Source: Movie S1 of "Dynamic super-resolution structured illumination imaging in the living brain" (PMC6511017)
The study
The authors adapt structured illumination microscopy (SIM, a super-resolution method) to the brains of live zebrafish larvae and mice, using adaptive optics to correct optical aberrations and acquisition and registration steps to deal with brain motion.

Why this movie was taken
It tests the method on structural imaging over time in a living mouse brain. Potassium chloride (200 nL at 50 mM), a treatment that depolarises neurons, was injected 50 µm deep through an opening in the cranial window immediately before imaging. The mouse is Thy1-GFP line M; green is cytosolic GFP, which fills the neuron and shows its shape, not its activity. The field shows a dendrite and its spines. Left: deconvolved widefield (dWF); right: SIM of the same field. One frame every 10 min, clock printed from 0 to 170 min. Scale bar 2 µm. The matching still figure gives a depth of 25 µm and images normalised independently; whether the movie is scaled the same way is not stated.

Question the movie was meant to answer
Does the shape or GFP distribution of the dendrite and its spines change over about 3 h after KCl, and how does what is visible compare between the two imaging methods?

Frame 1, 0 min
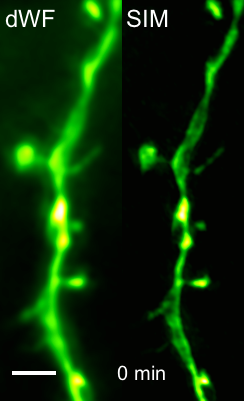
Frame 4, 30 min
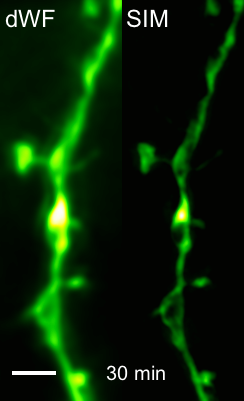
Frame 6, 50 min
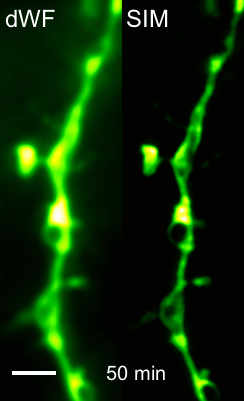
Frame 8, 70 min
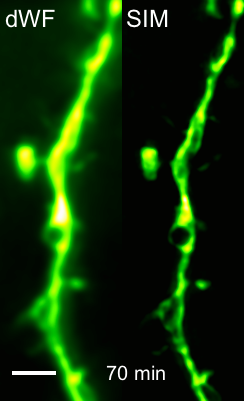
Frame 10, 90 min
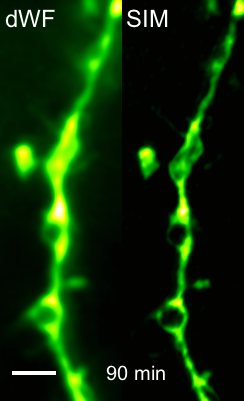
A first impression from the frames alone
Cavities sit off-centre under a thin one-sided rim, as if the dendrite were wrapping something. Seen: at both sites a near-normal strand of shaft continues along one flank while a very thin rim bows out on the other. The rim sometimes fades or appears incomplete (mid-shaft at 80 and 110 min, lower site at 110 min). Inference: besides an internal vacuole pushed to one side, the ring could be cytosol cupping an unlabelled neighbour, such as a bouton, a glial or microglial process, or an extracellular pocket being engulfed. The notes mostly weigh an organelle against a looping process; a dendrite enclosing another cell's structure would also give a persistent, GFP-free, roughly micron-sized space. A single plane cannot separate a closed shell from an open ring or cup.

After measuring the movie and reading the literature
Off-centre dark holes, more likely inside than wrapped
In one mouse dendrite imaged after a potassium injection, two dark holes come to lie to one side under a thin glowing rim; one of the two clearly opens inside an already glowing swelling, which fits a swollen body inside the dendrite better than a dendrite wrapping a neighbour, while the other could not be settled.

What decides this finding is missing: no organelle label, extracellular dye or separate z-planes. Everything about what fills the cavities is therefore inference, from one dendrite with two sites.

Seen: after KCl, dark cavities lie beside a continuing strand of shaft under a thinner outer rim. The first reader's description is partly right. At mid-shaft a well enclosed ring is present in 13 of 13 frames from 50 min, not before, and the shaft side is 3-8 times brighter than the rim in the 11 frames measured. At the lower site the rim is one-sided in only 5 of 18 frames. The rim dims at 80 and 110 min, but no breach is shown and other frames are as faint.

The reader asked whether the dendrite wraps an unlabelled neighbour. At 1 of 2 sites the history argues against it: the lower hole opens within a bulge already filled with GFP and already closed, in 5 of 5 frames at 0-40 min. A closing loop should start as dark outside space with a gap. The mid site is not so clear. Its pocket is grey before it is black, but hardly enclosed at 0-40 min and nearly dark on its outer side at 10 min.

Closure above and below was tested indirectly, with mixed results. Widefield light over the lumen exceeds the mean of brightness-matched controls in 28 of 28 site-frames, but reaches their 95th percentile in only 10: 9 of 14 lower, 1 of 14 mid, and none of the settled mid rings or late one-sided lower rings. The lumens are also blacker than a simple closed shell predicts. SIM undershoot could explain that, but its size is assumed, and without it the synthetic closed shell does not give the excess.

The source paper prints these frames, arrows the lower cavity and calls such regions likely swollen mitochondria; it does not discuss the rim. Its figure averages 1.6 µm of depth, so 'single plane' is wrong there. A dendrite listed without KCl shows the same one-sided rim, so KCl need not be the cause. The nearest other paper opened shows mitochondria and ER both swelling and rounding after NMDA.

I favour an internal body (80% overall, stronger at the lower site); mitochondrion, ER and vacuole cannot be separated. Wrapping is unsupported but not excluded, chiefly at mid-shaft. What is new is descriptive only.

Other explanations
(a) Dendrite cupping or encircling a bouton, glial process or extracellular pocket: about 12% (lower about 6%, mid about 18%). For: near-black SIM lumen; poorly enclosed early pocket at mid; no significant widefield excess over settled mid rings (0 of 13 at the 95th percentile). Against: the lower hole opens in filled, closed cytosol in 5 of 5 early frames.
(b) Two labelled strands overlapping or diverging in projection (Fig. 4E averages 1.6 µm): about 5%. For: projection can make a loop. Against: stable near-circular mid outline for 2 h and the in-place darkening below.
(c) Reconstruction artefact as the cause of the cavities: about 3%. Against: they are also visible in widefield at mid and at lower 90 and 170 min. But lumen blackness and apparent rim gaps could be filter or display effects; Fig. S9 shows the notch filter darkening the background, without measuring undershoot.
Swollen mitochondrion versus ER or other vacuole: not separable here.

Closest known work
NEAREST, opened: PMC6511017 (source): same cavities, read as likely swollen mitochondria. What is left as new is only descriptive: the one-sided rim, its timing at each site, and the lower hole opening inside a closed bulge.
PMC11816953 (opened): after NMDA in cultured hippocampal neurons, electron microscopy shows dendritic mitochondria and ER swelling and rounding. Same kind of change; different stimulus and system, minutes not hours, and no GFP-void rim in the passages read.
PMC12502544 (opened): dendritic beading after NMDA/4-AP in young brain; no voids in the passages read.
PMC3137632 (opened): dendritic injury with spreading depolarisation in GFP-M mice; no voids in the passages read.
PMC3055997 (opened): KCl spreading depression and mitochondrial injury; no match to the swelling words.
PMC10902105, PMC9895827, PMC9403541 (titles/openings only): shadow imaging and spinules, leads for the wrapping rival. A search for dendrites encircling boutons gave no close case in titles and openings.

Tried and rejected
First circle fit: wrong centre for the lower site and unstable; only the scale bar kept. A check rows for mid 0-40, 110 and 170 min: seed fell on bright shaft; not used. Forward model without undershoot speaks against a closed shell; kept as counter-evidence, not decisive, because undershoot reverses it, though its size is assumed. Distance-matched controls were too lenient; rerun with brightness-matched controls, which weakened the mid-site result. Other enclosed shaft holes at y<200 px occur in 15 of 18 frames but are only partly dark and were not tracked, so they are not counted as cases. Brightness over time not used across frames.

